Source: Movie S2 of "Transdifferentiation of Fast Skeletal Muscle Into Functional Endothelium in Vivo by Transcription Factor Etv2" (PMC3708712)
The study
Etv2 is a regulator of blood vessel development. The authors made transgenic zebrafish in which heat shock switches on Etv2 throughout the embryo (hsp70l:etv2), and examine how cells respond at later embryonic stages.

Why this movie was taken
It is the heat-shocked member of a pair; Movie S1 is the same genotype without heat shock. A living triple transgenic embryo (kdrl:GFP / mylpfa:mRFP / hsp70l:etv2) was heat shocked at 24 h postfertilization (38.5°C, 30 min in the standard protocol) and its trunk filmed by confocal time-lapse from 8 h to 22 h after heat shock. Single panel, 47 frames; frame interval and scale bar not given. Green: kdrl:GFP, a reporter for a vascular gene (a VEGF receptor), normally seen in the axial vessels and the intersomitic vessels. Red: mylpfa:mRFP, which labels fast skeletal muscle fibers. The Etv2 protein is fused to mCherry, so it also appears red, but in nuclei.

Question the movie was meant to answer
After a pulse of Etv2, how do the green-labelled and red-labelled cells of the trunk behave over time, in marker expression, shape and position?

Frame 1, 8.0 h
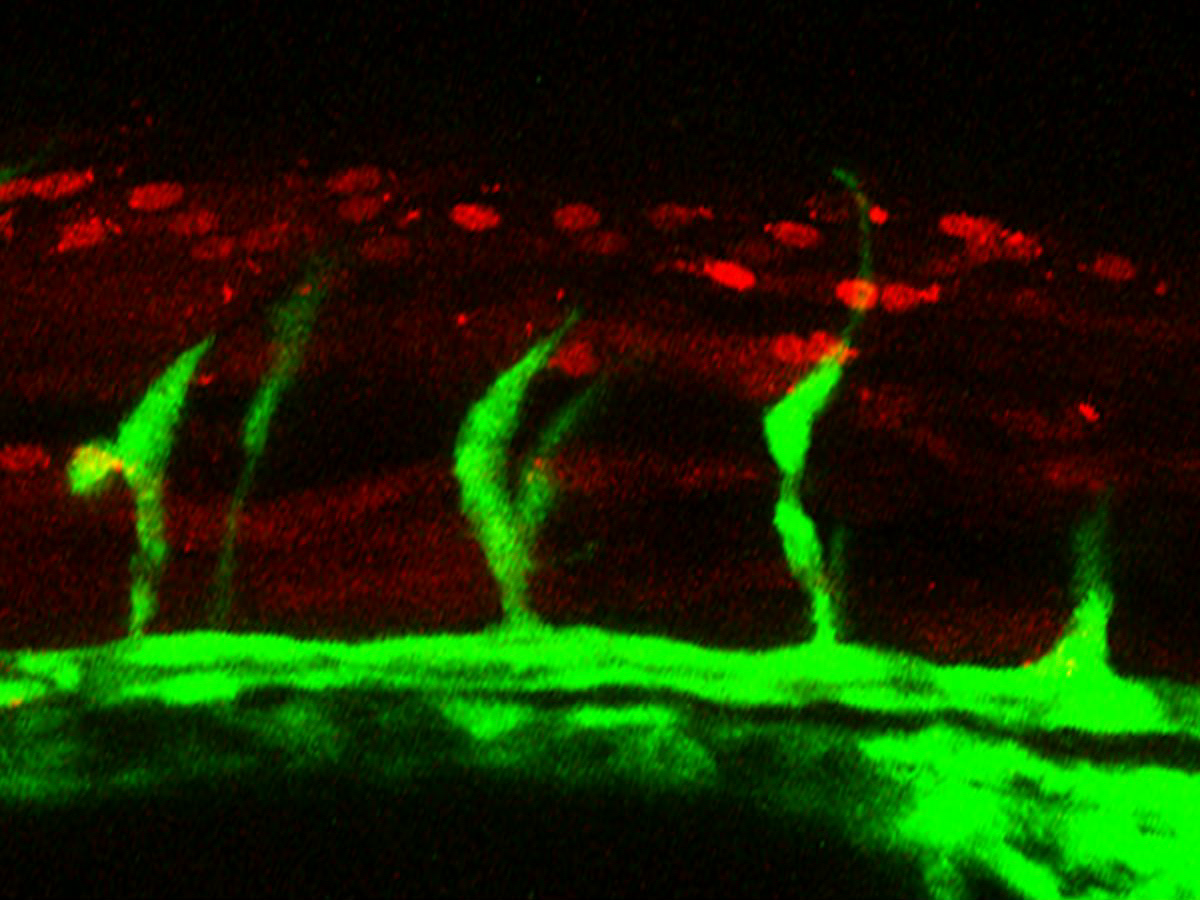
The trunk of this embryo, now roughly 32 h old, holds two mesodermal tissues that normally keep separate fates. Endothelial cells, reported by kdrl:GFP, line the axial vessels along the ventral side and sprout intersomitic vessels dorsally between the muscle blocks. Fast muscle fibres, reported by mylpfa:mRFP, run lengthwise through each somite. Etv2 normally acts early, switching on vascular genes such as kdrl in endothelial precursors, and its expression then falls. The heat shock supplied it everywhere, so the experiment asks whether cells already committed to muscle can still respond to it.

Eight hours on, muscle still shows essentially no kdrl:GFP: its faint lengthwise mRFP bands remain separate from the strongly labelled vessels. Oval red bodies along the dorsal trunk look like nuclei, so they probably carry persisting Etv2-mCherry rather than muscle mRFP. One rounded cell beside an intersomitic vessel carries both signals; it could be a converting cell, an endothelial cell retaining Etv2-mCherry, or overlap in depth.

The intersomitic vessels look uneven. Most taper out partway up the somite, and one sends a thin process to the dorsal side. In unperturbed embryos they have usually reached the dorsal trunk and begun joining by this age, so excess Etv2 may be hindering sprouting, although the optical depth could also truncate them.

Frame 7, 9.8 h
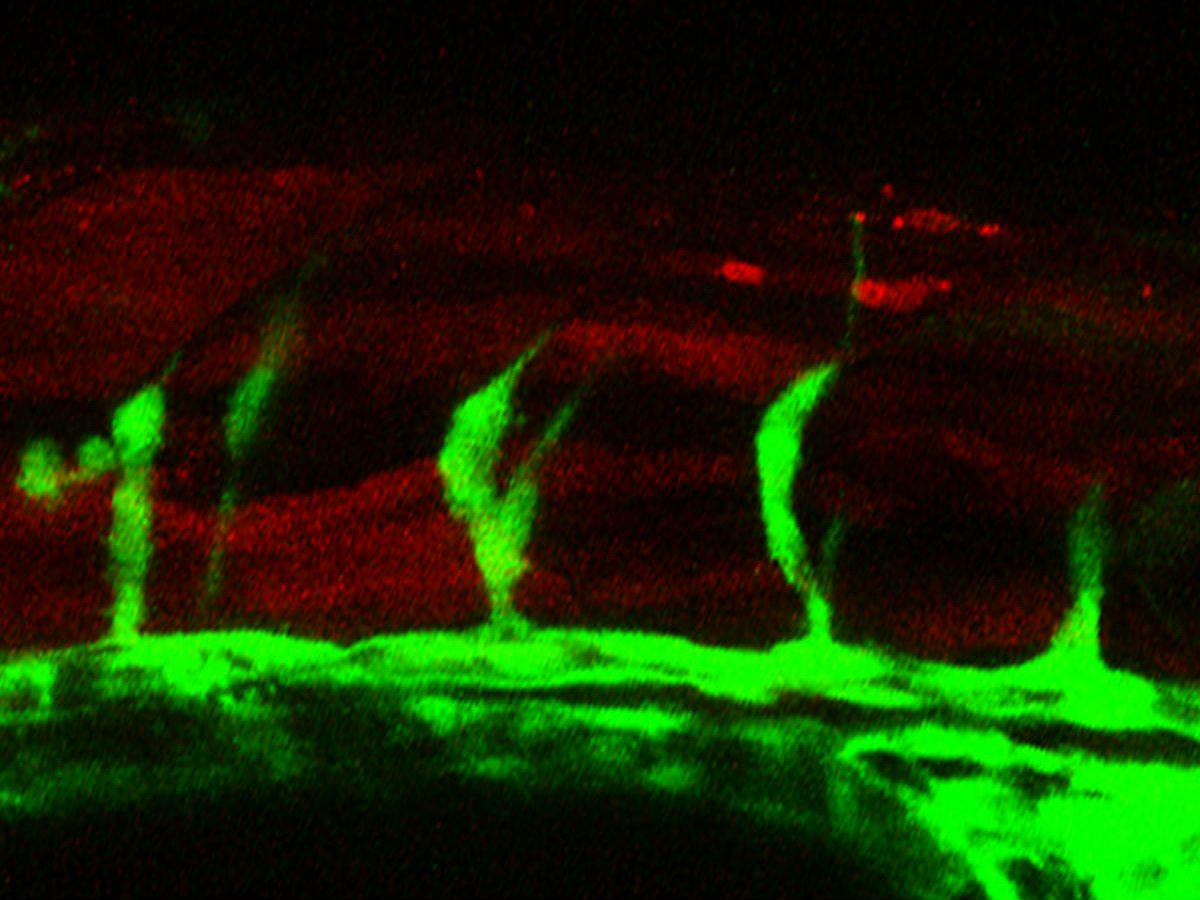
Etv2-mCherry is probably being cleared after the pulse. The oval nuclear signals along the dorsal trunk fade steadily, and by 9.8 h only a few bright, granular bodies remain. Bleaching alone is unlikely, because muscle mRFP strengthens over the same interval, as expected if fast fibres are still maturing, although a drift in focal depth could contribute to both changes. Faint, diffuse kdrl:GFP now appears within the muscle region toward one end of the field. It may be the first vascular reporter expression in muscle, but it is too weak to separate from deeper vessels.

The intersomitic sprouts do not advance. One draws its tapered tip down into a blunt, rounded end, and the thin dorsal process on another shortens, which favours impaired sprouting over simple truncation by depth. The double-labelled cell beside the first sprout loses most of its red signal, elongates, then resolves into two rounded, linked bodies. This could be division, fragmentation or beading of a process; its identity remains open.

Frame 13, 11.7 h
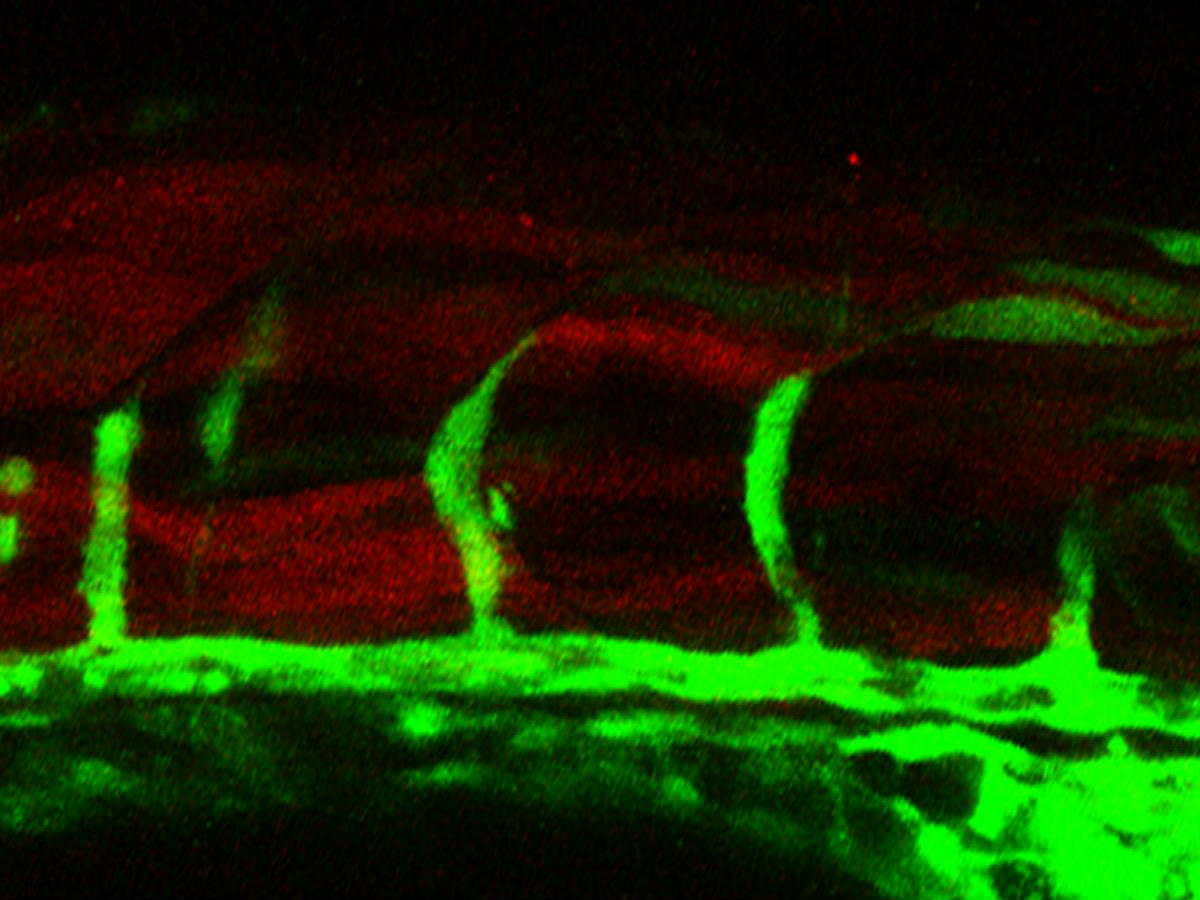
Muscle cells are now switching on a vascular gene. The faint kdrl:GFP noted at 9.8 h was an early sign of this: it brightens in place into long, spindle-shaped cells lying lengthwise in the dorsal somite, as muscle fibres do. Weaker bands follow in the neighbouring somite by about 10.7 h, then mid-somite. Cells migrating out of vessels would be expected to arrive already bright, so new expression fits better. Whether these cells are losing muscle mRFP is still unclear, though it looks weak in the brightest.

The dorsal nuclear Etv2-mCherry signals have almost gone by 11.0 h, while kdrl:GFP is still rising. GFP maturation accounts for some lag; Etv2 may also have started a vascular programme that outlasts it.

Sprouts keep regressing. One side branch thins, beads and is reduced to small remnants, and a smaller one nearly disappears. The rounded bodies beside the first vessel separate further, favouring fragmentation, although death is not shown.

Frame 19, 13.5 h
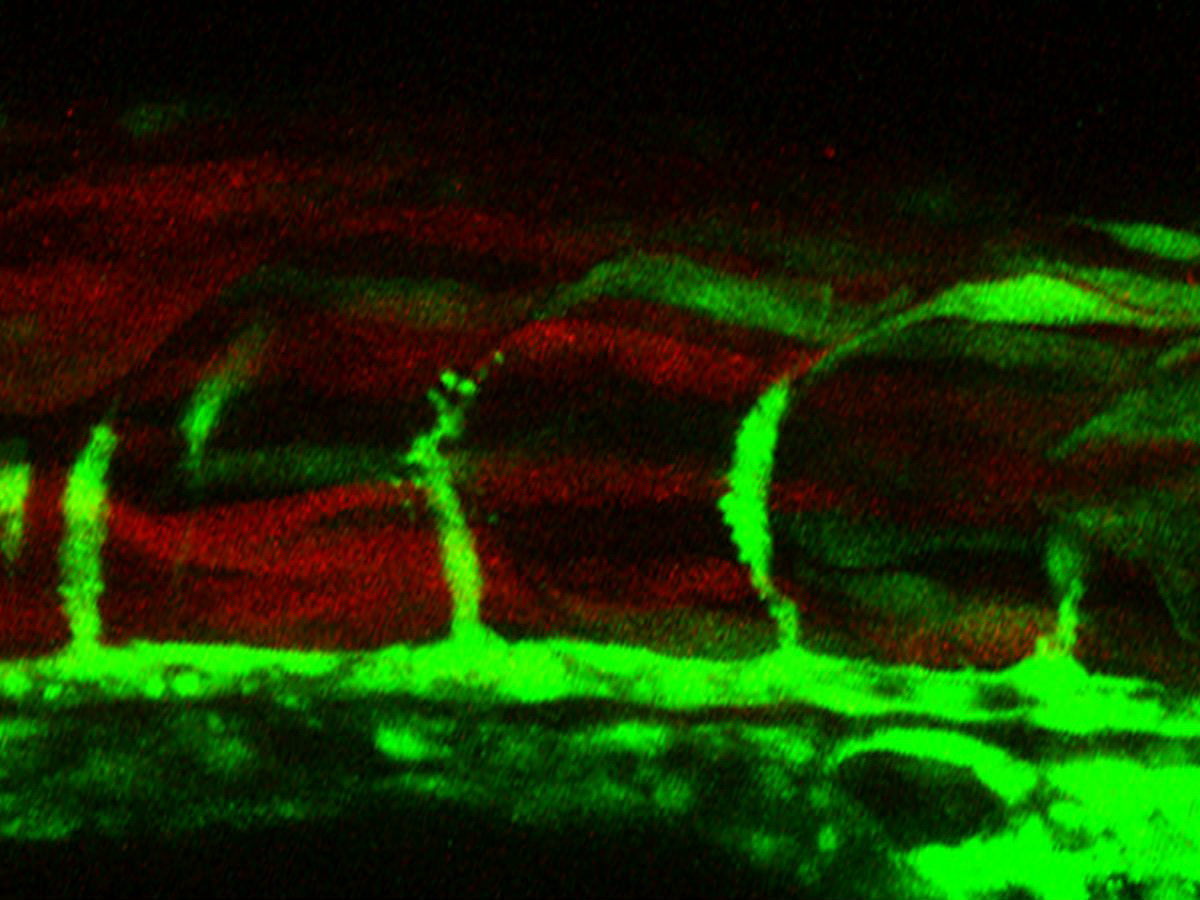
The muscle response is spreading, while the original vessels begin to break down. kdrl:GFP strengthens within spindle-shaped cells that stay in place in the dorsal somites, and it appears in further somites and in ventral cells near the axial vessel. This staggered onset fits cells switching the gene on independently, perhaps according to the Etv2 dose each received. A ventral patch carries both reporters, suggesting mixed identity, although mRFP may outlast its gene's activity and depth overlap is possible. The brightest cell's tapered end reaches an intersomitic vessel tip, but fibres normally end at this somite boundary, so fusion is not shown.

One intersomitic vessel loses its smooth outline between about 12.0 and 12.6 h. Its dorsal half turns granular and sheds particles, then thins to a beaded remnant, while its base stays intact. Such rapid, local fragmentation resembles endothelial apoptosis and goes beyond simple retraction, though light damage could contribute. The next vessel develops a blebbed edge by 13.5 h and may be following. The axial vessels remain continuous.

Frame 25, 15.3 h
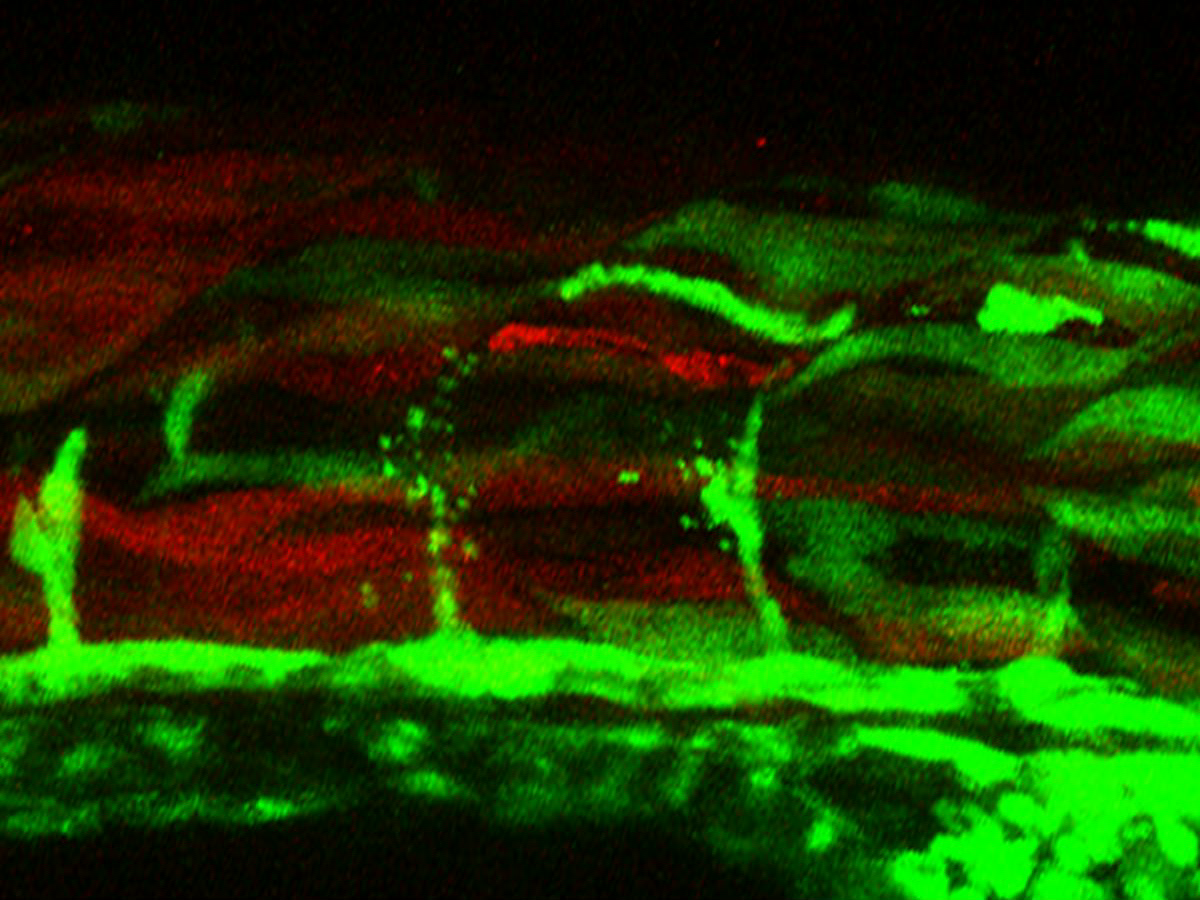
Some muscle fibres now collapse in shape. The brightest kdrl:GFP cell shortens abruptly into a compact, irregular body between 14.1 and 14.4 h. By 14.7 h, a fibre in the neighbouring somite has narrowed to a bright cord. Because these changes are so sudden, the brightening probably includes GFP concentrating in a smaller volume. An mRFP-rich fibre with little visible kdrl:GFP also condenses and becomes uneven, so collapse need not follow strong reporter expression. Loss of anchorage, hypercontraction or death could explain it, as could remodelling; none shows a finished endothelial cell. A dimmer fibre still reaches the vessel tip after the brightest cell shortens, so the earlier contact was probably that neighbour's.

Other fibres keep their length as kdrl:GFP spreads, including in the mixed ventral patch.

The fragmenting intersomitic vessel is now beaded almost to its base, and the next sheds particles from its middle while a thin strand persists, strengthening the case for endothelial death. A kdrl:GFP-bright body at the edge of the field approaches the first vessel and presses against it by 15.0-15.3 h. It is probably one of the bodies that separated there earlier, and may be a motile cell or a phagocyte's cargo. The upper axial vessel thins between the first two intersomitic vessels, although a dimmer link persists, and part of the ventral vascular mass breaks into rounded bodies.

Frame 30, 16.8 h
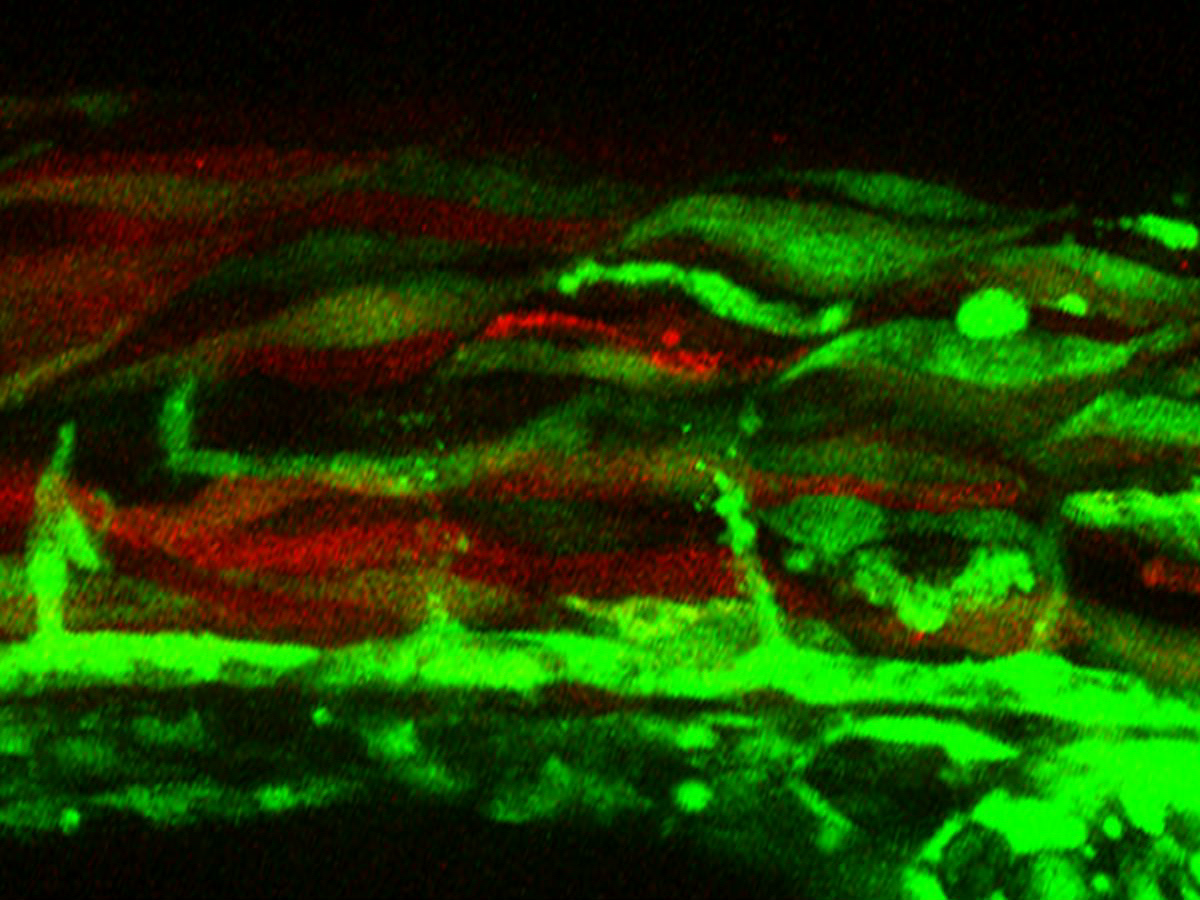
More muscle fibres turn on the vascular reporter while others lose their fibre form. In less affected somites, kdrl:GFP rises inside spindle-shaped cells that still contain mylpfa:mRFP. Both signals fill the same outlines, which strengthens the case for co-expression within muscle over depth overlap.

A ventral fibre beyond the shedding vessel brightens and crumples into a curved, lumpy body from about 15.9 h. This takes nearly an hour, slower than the first collapse, and the mixed ventral patch also becomes ragged. The first collapsed cell rounds into a smooth ball beside a small fragment. It keeps its GFP, so it has probably not lysed, but rounding fits detachment or early death better than vessel formation. The cord-like cell barely changes.

Endothelial loss continues: the shedding vessel's upper strand breaks by 16.5 h, and its neighbour shrinks to a stump as its debris disappears, perhaps engulfed. The bright body that reached the first vessel spreads along it, and from about 15.9 h a pointed process emerges on the opposite side; by 16.8 h much of the body lies there. Crossing a vessel in this way fits a motile cell, or a phagocyte carrying labelled material, better than passive debris, although it may pass in front of or behind the vessel. The axial vessel keeps its thinned stretch between the first two intersomitic vessels.

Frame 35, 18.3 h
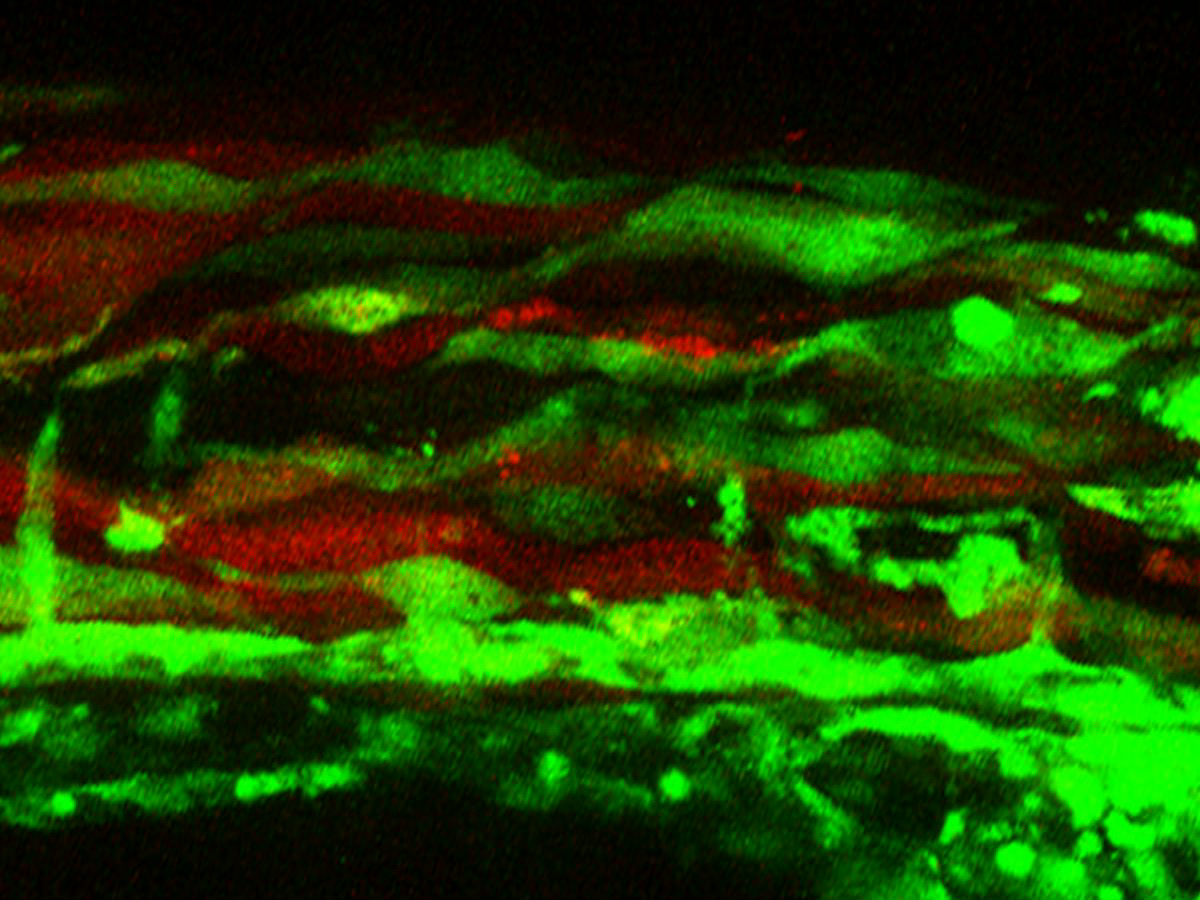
Collapse can now be followed to cell loss. The cord-like fibre holds its form until 17.4 h, breaks into rounded lumps by 17.7 h, dims at 18.0 h and is gone by 18.3 h, while neighbouring cells stay in view. Its condensation was therefore probably a step toward death, not remodelling into endothelium. Lysis or engulfment could remove the GFP, though fragments may also have left the focal plane. The first collapsed cell still persists as a ball, so clearance varies.

A second ventral fibre condenses beside the crumpled one. Together they edge a dark space resembling a lumen, but it forms by shrinkage and nothing shows a vessel. A dorsal spindle cell carrying both reporters also compacts by 18.3 h, yet stays connected to thin processes that follow the somite boundary; it could be remodelling, or a shrinking fibre still anchored at its ends. Other fibres keep their spindle shape as kdrl:GFP rises, including one above the axial vessel.

The shedding intersomitic vessel thins near its base, leaving its upper fragment nearly isolated. The body that crossed the first vessel comes free on the far side by 17.1 h, carries both signals and moves on, leaving the stalk smooth behind it. A vessel cell rounding off in place would not explain that path. The axial vessel stays thin between the first two intersomitic vessels.

